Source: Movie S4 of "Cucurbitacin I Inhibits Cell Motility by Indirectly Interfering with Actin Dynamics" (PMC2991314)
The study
The authors add cucurbitacin I, a plant triterpenoid, to cultured mammalian cells (MDCK epithelial and B16-F1 melanoma) and to Dictyostelium discoideum amoebae, film the cells, and test what the compound does to cell movement and to actin.

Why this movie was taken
It is the Dictyostelium motility test. Strain NC4A2 amoebae were left to attach to a plastic Petri dish for 1 h in HL5 growth medium, then filmed at room temperature. There is one panel, in greyscale transmitted light (it looks like phase contrast; the paper does not say for this movie), with no fluorescent marker. The same dish is filmed for 1 h without compound, 1.5 h with 200 nM cucurbitacin I, then 1.5 h with 2 µM; a label at top right gives the condition. Images were taken every 15 s according to the caption, but the file seems to show one distinct image about every 30 s. The printed clock (h:min:s) runs from 00:00:00 to 03:59:30. Scale bar 10 µm.

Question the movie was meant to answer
Do the speed and shape of moving Dictyostelium amoebae differ, or not, between no compound, 200 nM and 2 µM cucurbitacin I?

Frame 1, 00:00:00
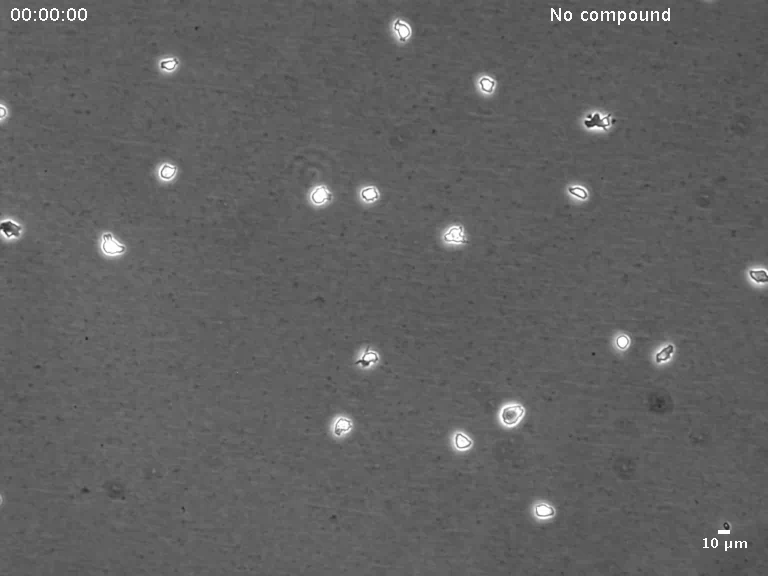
These are vegetative Dictyostelium amoebae, single cells that crawl by continually rebuilding the actin cortex beneath their membrane. From other work, Arp2/3-driven actin assembly, switched on by SCAR/WAVE, pushes out pseudopods, while myosin II contracts the rear and filament disassembly returns subunits for the next protrusion. The same actin machinery forms the cups that axenic strains use to drink medium. In rich HL5, with no imposed chemoattractant gradient, crawling should be largely random, with direction changing as new pseudopods appear.

Cucurbitacins disturb actin in several mammalian cell types. If cucurbitacin I reaches a conserved part of actin turnover here, pseudopods should stall and cells slow or change shape; if its target is absent, or the drug does not get in, crawling should continue. The untreated hour supplies each dish's own baseline.

The amoebae are now attached and mostly solitary, with no streams or aggregates to suggest starvation development. Many have angular or lobed outlines roughly 10–20 µm across, consistent with active protrusion, and a few carry darker, probably thinner, spread regions. One is compact and round, perhaps weakly attached or preparing to divide. Shapes thus vary widely before any drug, and speed cannot be judged from one frame.

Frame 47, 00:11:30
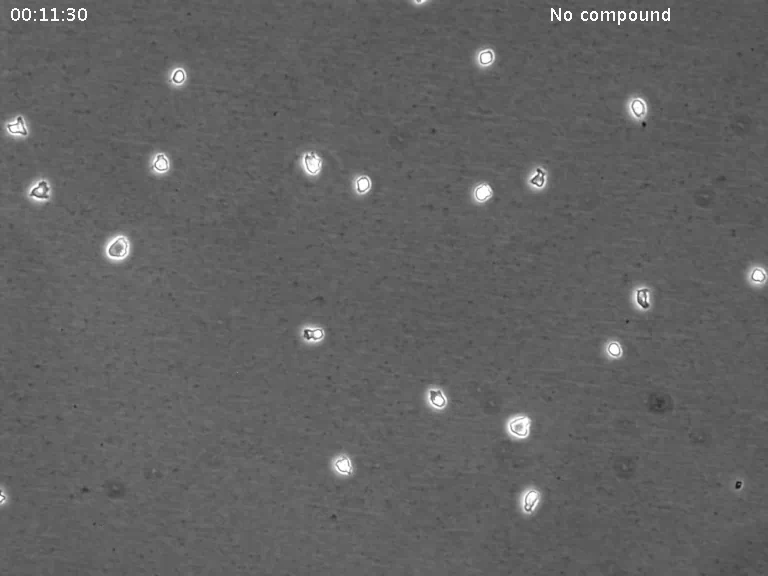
Before any drug, the amoebae are crawling and rebuilding their cortex within minutes, without a shared direction. Several cells, including two in the centre of the field, end about 40–50 µm from where they began, a net rate near 4 µm/min; true path speed is higher because they turn. Others shift only about 10 µm or less, among them two of the largest cells, which still change outline. Pseudopod activity therefore need not produce travel, perhaps because competing protrusions cancel out or adhesion differs.

One of the travelling cells alternates between stretched, lobed and compact shapes. The dark spread regions appear and vanish, fitting temporary flattening onto the plastic. Repeated actin assembly and rear contraction probably drive this cycle, though neither molecule is visible.

The initially round cell reshapes and moves slightly without dividing, so rounding alone did not signal mitosis. The baseline is this wide mix of speeds and shapes, so any drug effect must show across many cells.

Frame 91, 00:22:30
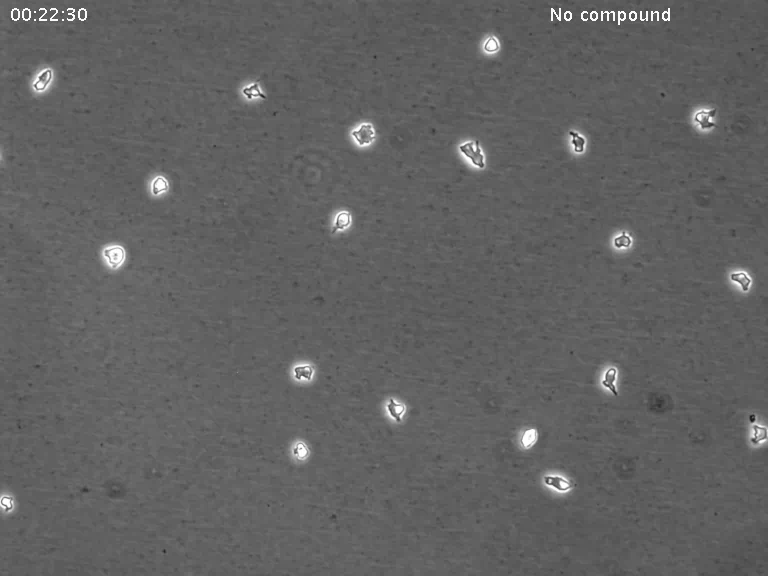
Still without drug, the amoebae keep crawling independently, and more of them are now spread and actively protruding. Over these 11 minutes several cells end roughly three cell diameters from where they began, in different directions, while one of the largest stays almost in place and still changes outline. One cell crawls out of the field and another enters. This again fits random motility without a common cue.

Spreading is quick and reversible. One cell in the upper centre stays compact until about 19:00, then by 21:00 has flattened, and at 22:30 it is elongated with a forked end. A neighbour does the reverse, pulling in from a ragged, spread form to a rounded body with one thin process. Cortical actin is probably being reassembled, and contraction reversed, within a minute or two.

The overall shift toward angular shapes, perhaps from continued settling onto the plastic, means cell shape drifts even untreated, so a later change could not automatically be credited to cucurbitacin I.

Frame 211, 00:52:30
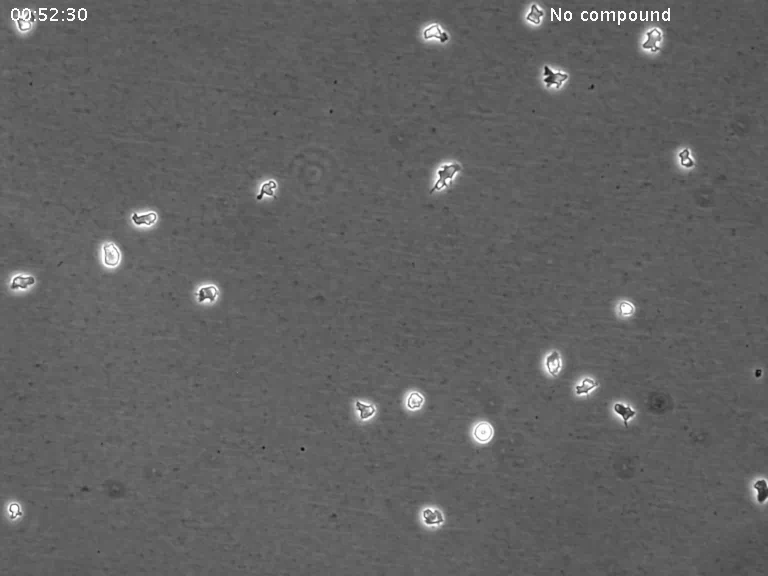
The untreated amoebae crawl rather faster than at the start, averaging about 5.3 µm/min between 30-s images against 3.6 in the first 11.5 minutes, and individual cells switch between lingering and travelling. One near the centre shifts only about two cell diameters until 37:30, then about five by 52:30. Probably its pseudopods stop competing and a dominant front persists while myosin II draws in the rear. A large cell at the left stays almost in place throughout, as before.

Contact between cells is transient. A motile cell meets a slower one in the lower field by 32:30, works around it, parts from it by 39:00 and is flat and well clear by 42:30. They neither stay attached nor follow each other, as expected for growing rather than aggregating cells.

The slower cell is now smooth and round. This could be mitotic rounding or weakened adhesion; only cleavage would settle it.

Flattened cells make up about 9% of cell sightings here, as between 11:30 and 22:30, against 2% before that. Spreading thus rose early and then levelled off, with single cells fluctuating around it, probably as the population finished settling onto the plastic. Because pace and shape both drift without drug, the later part of this hour is the fairer baseline.

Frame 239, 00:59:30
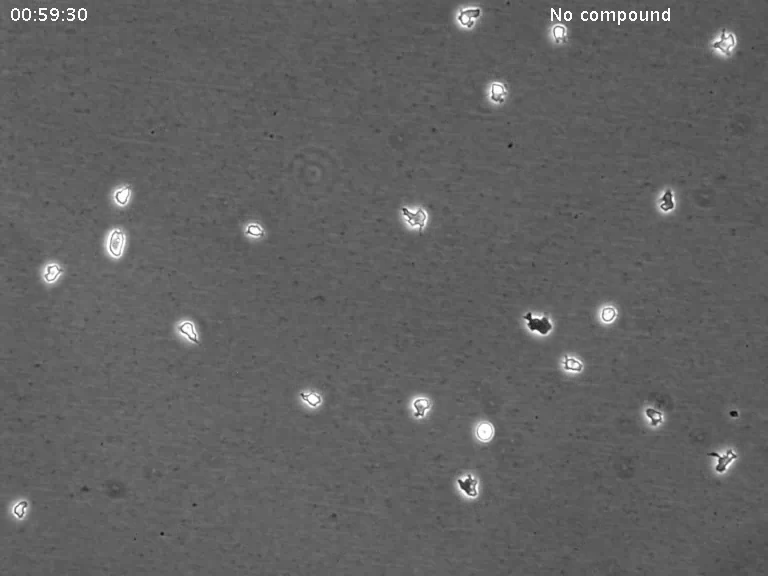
The untreated amoebae are still crawling independently at the end of their baseline hour, so actin-driven motility has not run down before 200 nM cucurbitacin I. Several cells end two to three cell diameters from where they began, and one leaves the field. A cell near the upper edge travels steadily one way until about 57:00, then turns by 59:30, a pattern expected if a dominant pseudopod persists for a few minutes before a new one takes over.

Spreading remains fast and reversible. A right-of-centre cell flattens by 54:00, is compact again at 57:00–58:00, and spreads fully by 59:30. This probably reflects shifting balances between cortical protrusion, adhesion and contraction.

The smooth, round lower cell has barely moved and has not visibly cleaved in seven minutes, so mitosis and weak adhesion both remain possible. Rounding and near-stationary behaviour already occur without drug; neither alone could signify a cucurbitacin effect.

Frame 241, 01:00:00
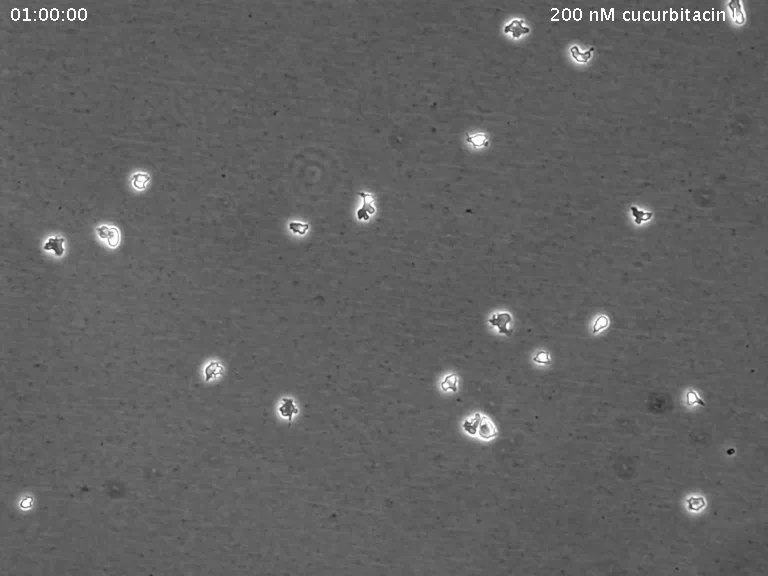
The amoebae kept crawling and remodelling through a pause for the addition of 200 nM cucurbitacin I, which the clock seems not to count. Many lie one to three cell diameters from their last positions, impossible in 30 s at the baseline pace but normal over several minutes. Fixed marks on the dish stay in place, so this is not a shift of the field. Cell number appears unchanged, so fluid exchange did not visibly detach them.

Ragged, lobed outlines persist, including a forked cell near the centre, so protrusive shapes are not abolished at this first time point. This says little about the drug, because exposure may be very short and some movement may predate it.

The smooth round cell is now oval beside a ragged neighbour. The latter is probably the cell from just below, since the unchanged count favours contact over division. Its loss of roundness suggests respreading, though the gap hides the event.

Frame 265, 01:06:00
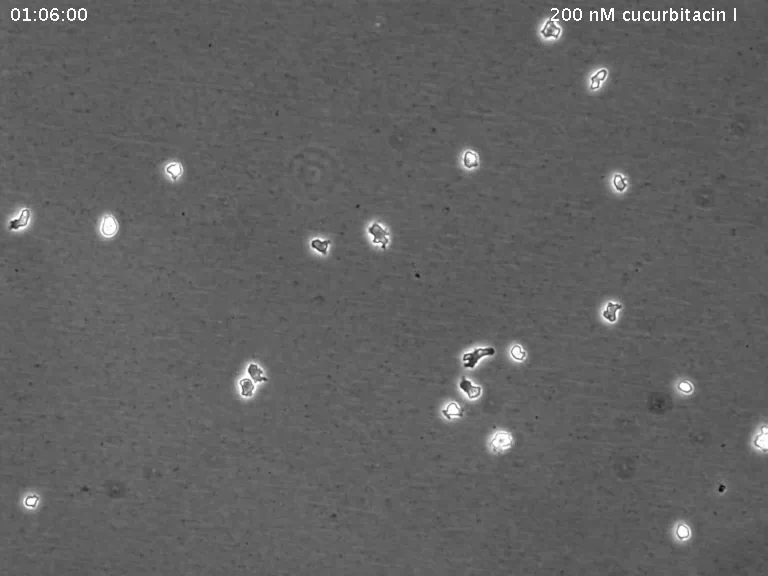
In the first six minutes at 200 nM cucurbitacin I, the amoebae keep crawling and reshaping much as in the baseline. Several end one and a half to two cell diameters away, in different directions, while others barely move. One cell leaves the field and another enters.

A central cell shows front and rear working in sequence. It stretches by 01:01, leaves a long thin tail behind a gathered body at 01:02, and has withdrawn or lost that tail by 01:03 as it moves away. The tail is probably a late-releasing adhesion, freed by myosin II contraction and membrane tension.

The ragged cell separates from the large oval one, meets the cell above and parts again. The two cells' unequal sizes and easy separation favour the earlier contact reading. Another pair meets by 01:04 and is still touching.

Some cells are smooth and compact, but others remain lobed, as before drug. No early stall or collapse appears; a slower effect, or poor drug entry, remains possible.

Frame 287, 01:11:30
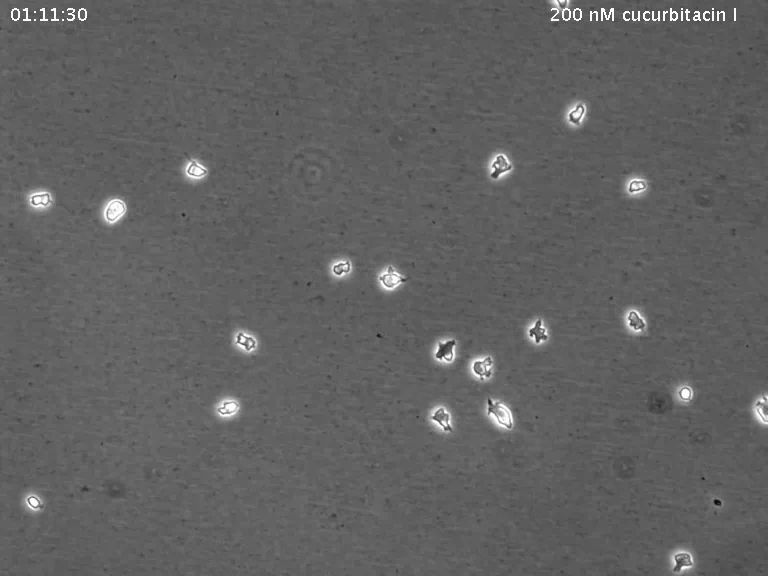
About 11 minutes into 200 nM cucurbitacin I, the amoebae still protrude, contract and crawl in independent directions. Several end about two cell diameters from where they were, while the compact cell at lower left barely moves, so the spread of behaviour resembles baseline.

The large lower cell, broad and ruffled at 01:06, stretches into a cylinder by 01:10, then shortens by 01:11:30 as its lower end draws in and the body moves about one diameter toward the upper, spiky pole. This fits a dominant front at the spiky pole, with the opposite end retracted, probably by myosin II; the spikes are then small leading protrusions.

Contacts remain brief. The touching pair has separated by 01:07:30. Two neighbours press into one rosette-like mass at 01:09, flatten side by side at 01:10 and are apart by 01:11:30. All 21 cells are still accounted for, so this was contact, not fusion or division.

Small cells become star-shaped or forked within a minute or two. Actin remodelling therefore probably continues, although slow drug action or poor entry cannot be excluded.

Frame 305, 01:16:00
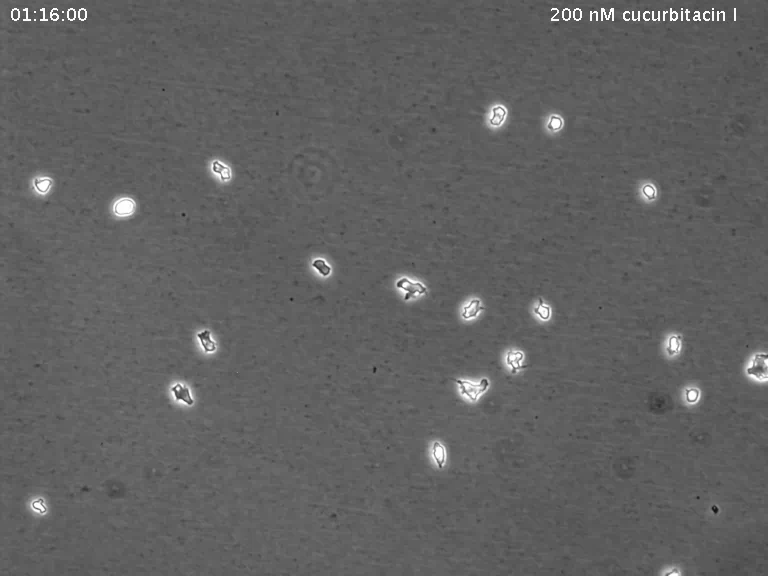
About 15 minutes into 200 nM cucurbitacin I, the amoebae still build and withdraw protrusions and travel independently. Three medium-sized cells end roughly two diameters away, two moving upward and one leftward. The compact cell at lower left and the small round one at right scarcely move, as some cells did before drug.

The large lower cell keeps advancing toward its spiky pole. That end broadens into ruffled lobes at 01:12 while the opposite end tapers, and the cell gains about two diameters by 01:15. By 01:16 it has two arms stretched apart and little further travel, probably because rival protrusions are competing.

Nearby cells spread and gather within a minute or two, so actin turnover appears to continue. The large left-hand cell briefly notches, then becomes a smooth oval; weaker adhesion or early mitotic rounding could explain this. One cell has left the field. A population-wide slowdown is still not evident: crawling averages about 6.5 µm/min here, slightly above the 5.8 of the last untreated minutes.

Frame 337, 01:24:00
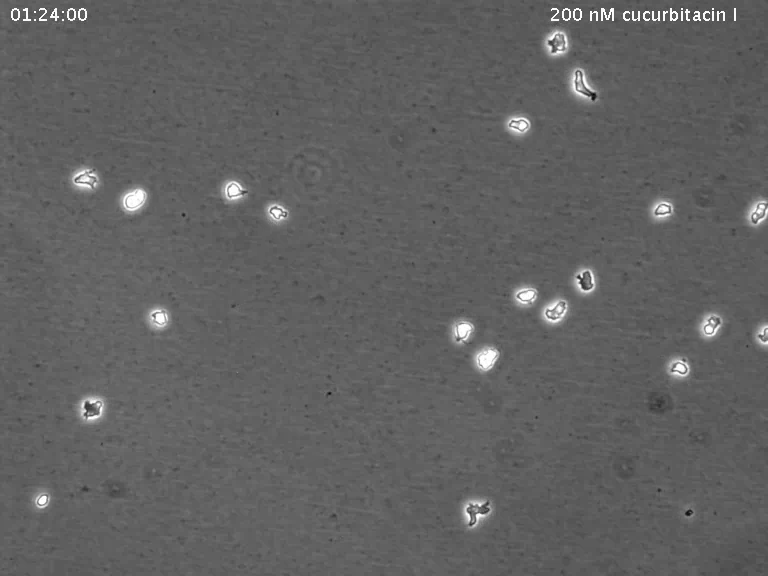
About 24 minutes into 200 nM cucurbitacin I, the amoebae still convert protrusion into travel. The fastest end roughly three to four diameters away in eight minutes: one at lower left crawls leftward, while another near the upper edge meets a neighbour, slides past it between 01:19 and 01:21, and emerges as an elongated cell. Others go about two to three diameters in different directions, well within the baseline range.

The two-armed large lower cell resolves its stalemate when one arm wins. The left arm has withdrawn by 01:17, the right one leads, and by 01:19 the body has been drawn after it, trailing a short tail that is gone by 01:20:30. The cell then advances slowly the same way as a compact body. The losing arm and tail were probably retracted by myosin II contraction. Its upper neighbour flattens around 01:18–01:21, then gathers and keeps moving, so reversible spreading continues.

The smooth oval cell at left barely moves and has not cleaved, leaving weak adhesion or mitotic rounding open. With most cells mobile, compaction in a few does not point to a drug effect, and a general actin block at this dose looks less likely, though not poor entry.

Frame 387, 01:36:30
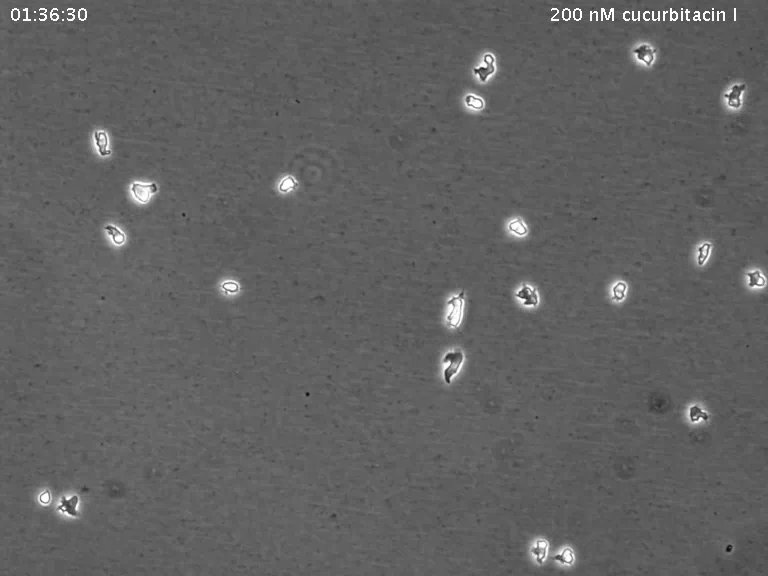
About 37 minutes into 200 nM cucurbitacin I, the amoebae still turn protrusion into sustained travel. One near the right edge moves up about five cell diameters in 12.5 minutes. In the upper left, a ragged cell and a more compact neighbour meet and slide past each other between 01:25:30 and 01:27:30; the compact one continues rightward, while the ragged one, coming from the right, passes beneath it, turns downward and ends about four diameters from its start. These distances match the faster baseline cells.

The smooth oval cell at left lengthens from 01:30, is a short rod by 01:34:30, and by 01:36:30 has an angular outline with a spread lobe, with no visible cleavage. This favours reversible compaction, probably weak adhesion, over mitotic rounding.

The two large central cells press together around 01:28, separate by 01:30 and then stretch; the lower one now has a flattened, hooked body. A smaller neighbour flattens fully at 01:32 and has gathered again by about 01:35. Actin assembly and contraction probably still cycle normally. The small lower-left cell remains nearly still even as another crawls up beside it, so immobility stays specific to individual cells. A slow-onset block looks less likely, though poor entry remains possible.

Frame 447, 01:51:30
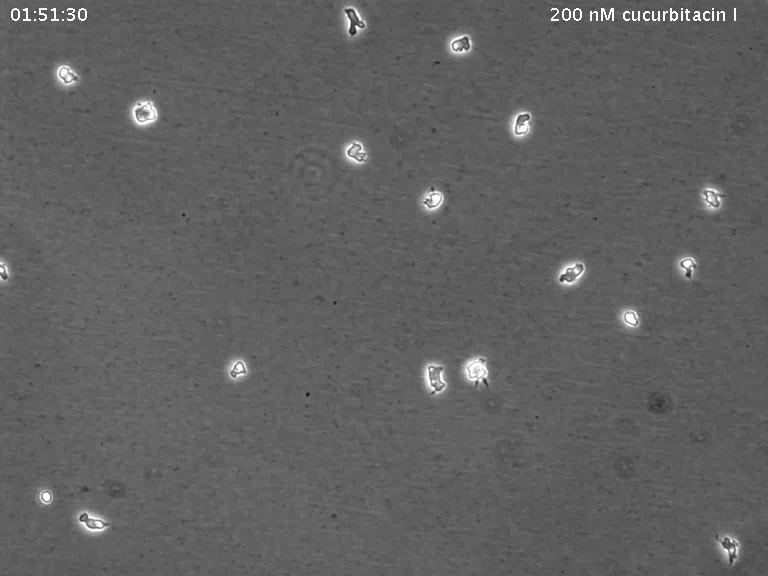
About 52 minutes into 200 nM cucurbitacin I, the amoebae still build a dominant front and sustain it. The clearest case, at lower right, crawls steadily toward the bottom edge for about six cell diameters in 15 minutes, a pace matching the faster untreated cells. It ends spiky and branched on top of a dark particle; whether it is engulfing it cannot be resolved.

The large left-hand cell, once smooth and nearly still, now travels about three of its diameters upward without cleaving. This further supports reversible compaction, probably from weak adhesion, over mitotic rounding. Another cell in the upper left-centre lingers until about 01:41:30, becomes star-shaped by 01:44, then moves off, perhaps as one pseudopod wins out. The lower-left crawler reverses course near the bottom edge.

Two upper cells press together at 01:39 and separate soon after. Four cells leave the field and one enters, so the drop to 18 reflects migration, not detachment. Only the small round lower-left cell stays put. Sustained motility argues against a slow general block at this dose.

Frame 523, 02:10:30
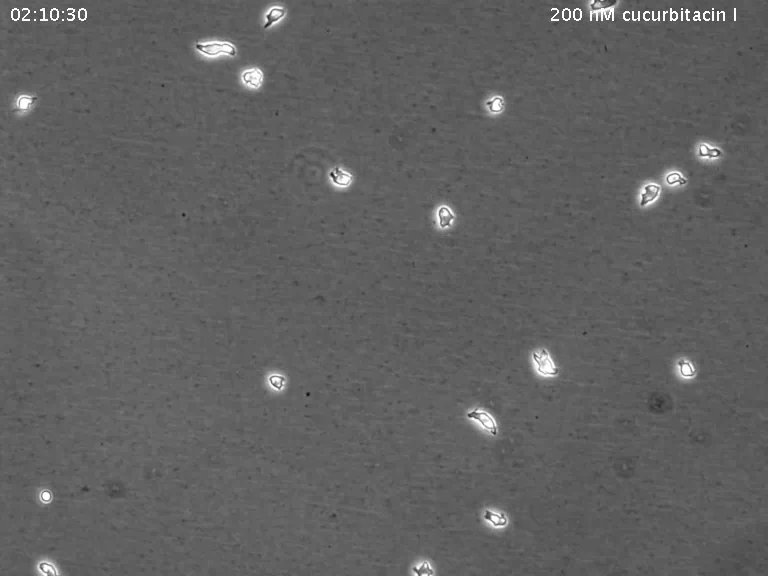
About 70 minutes into 200 nM cucurbitacin I, the amoebae still turn protrusion into travel at baseline-like rates. A cell in the right half crawls up and rightward for about five diameters in 19 minutes, stretching against a smaller neighbour around 02:07 before shortening and separating.

Compaction and locomotion are not mutually exclusive. The large upper-left cell is compact from 01:55 to 02:04 yet shifts about two diameters rightward, then elongates by 02:07. Small actin-rich protrusions, unresolved here, may drive it while adhesion is limited.

The lower large central cell runs through its shape cycle twice. It is three-armed at 02:04, gathered by 02:05, stretched at 02:06–02:07:30, compact at 02:08, and by 02:10 flat with three arms again, narrowing to a curved body at 02:10:30. Its path bends back on itself and it ends only two to three diameters away, as expected if rival pseudopods redirect it.

Other pairs touch and part. Two cells leave and three enter, giving 19, with no evident division. The round lower-left cell alone stays fixed, so it may be nonviable. A slow general actin block at this dose now looks unlikely; poor entry remains possible.

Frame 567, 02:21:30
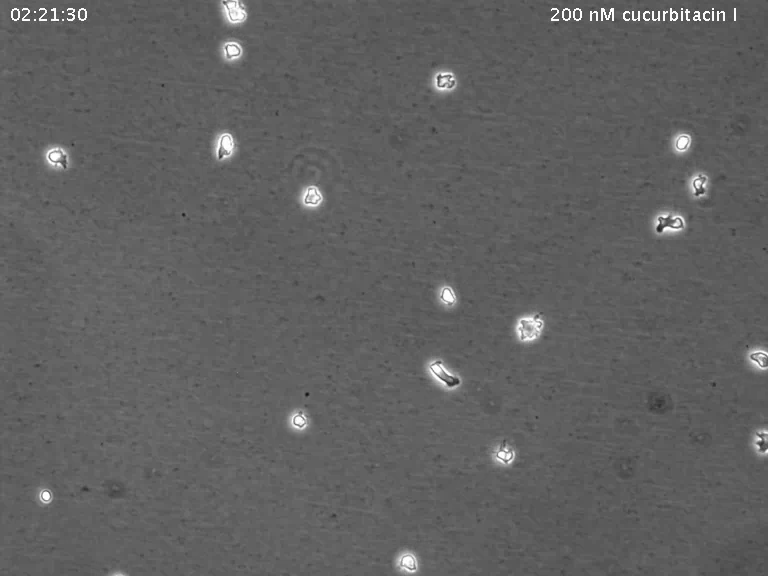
About 81 minutes into 200 nM cucurbitacin I, the amoebae still hold a direction for minutes at baseline-like rates. The clearest is a central cell that moves steadily downward about four of its diameters in 11 minutes while staying fairly compact, so locomotion does not require broad flattening. Another crawls about as far, to the right edge.

A larger cell at upper right does the opposite, remodelling vigorously but ending under two diameters away. It is flat and ragged at 02:12, star-shaped at 02:16, flat again at 02:20 and two-lobed by 02:21:30. Actin assembly and contraction are probably cycling without one front winning for long.

Its two neighbours press together from about 02:14 to 02:18, then part, one briefly flattening. Two upper cells also meet around 02:18 and separate.

One cell leaves and one enters, so 19 remain, with no visible division. The round lower-left cell is still fixed. Continued reshaping further weakens the case for slow actin disruption at this dose; poor entry is untested.

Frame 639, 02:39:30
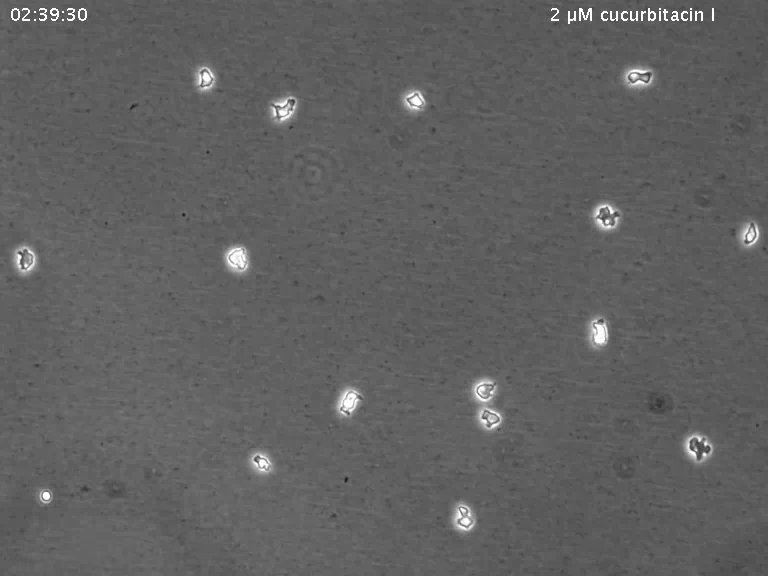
About 9 minutes into the tenfold higher dose, 2 µM cucurbitacin I, the amoebae still protrude, steer and travel, so no rapid motility arrest is visible. Most moved somewhat further across the switch than in neighbouring three-minute steps, so an uncounted pause for drug addition is likely.

One lower-right cell had been crawling rightward; at 2 µM it reverses and covers about three diameters leftward, ending beside a neighbour without fusing. A new pseudopod has probably replaced its old front. Another cell near the bottom edge turns into the field and moves up about two and a half diameters, while the large left-hand cell keeps its downward course begun at 200 nM.

A ragged upper-right cell stays flattened and many-lobed while travelling, so spreading persists too. The large central-right cell lingers, as untreated cells often did. Three cells have left the field, giving 16, with no visible division or detachment. The round lower-left cell remains fixed. A slower effect or poor entry remains possible.

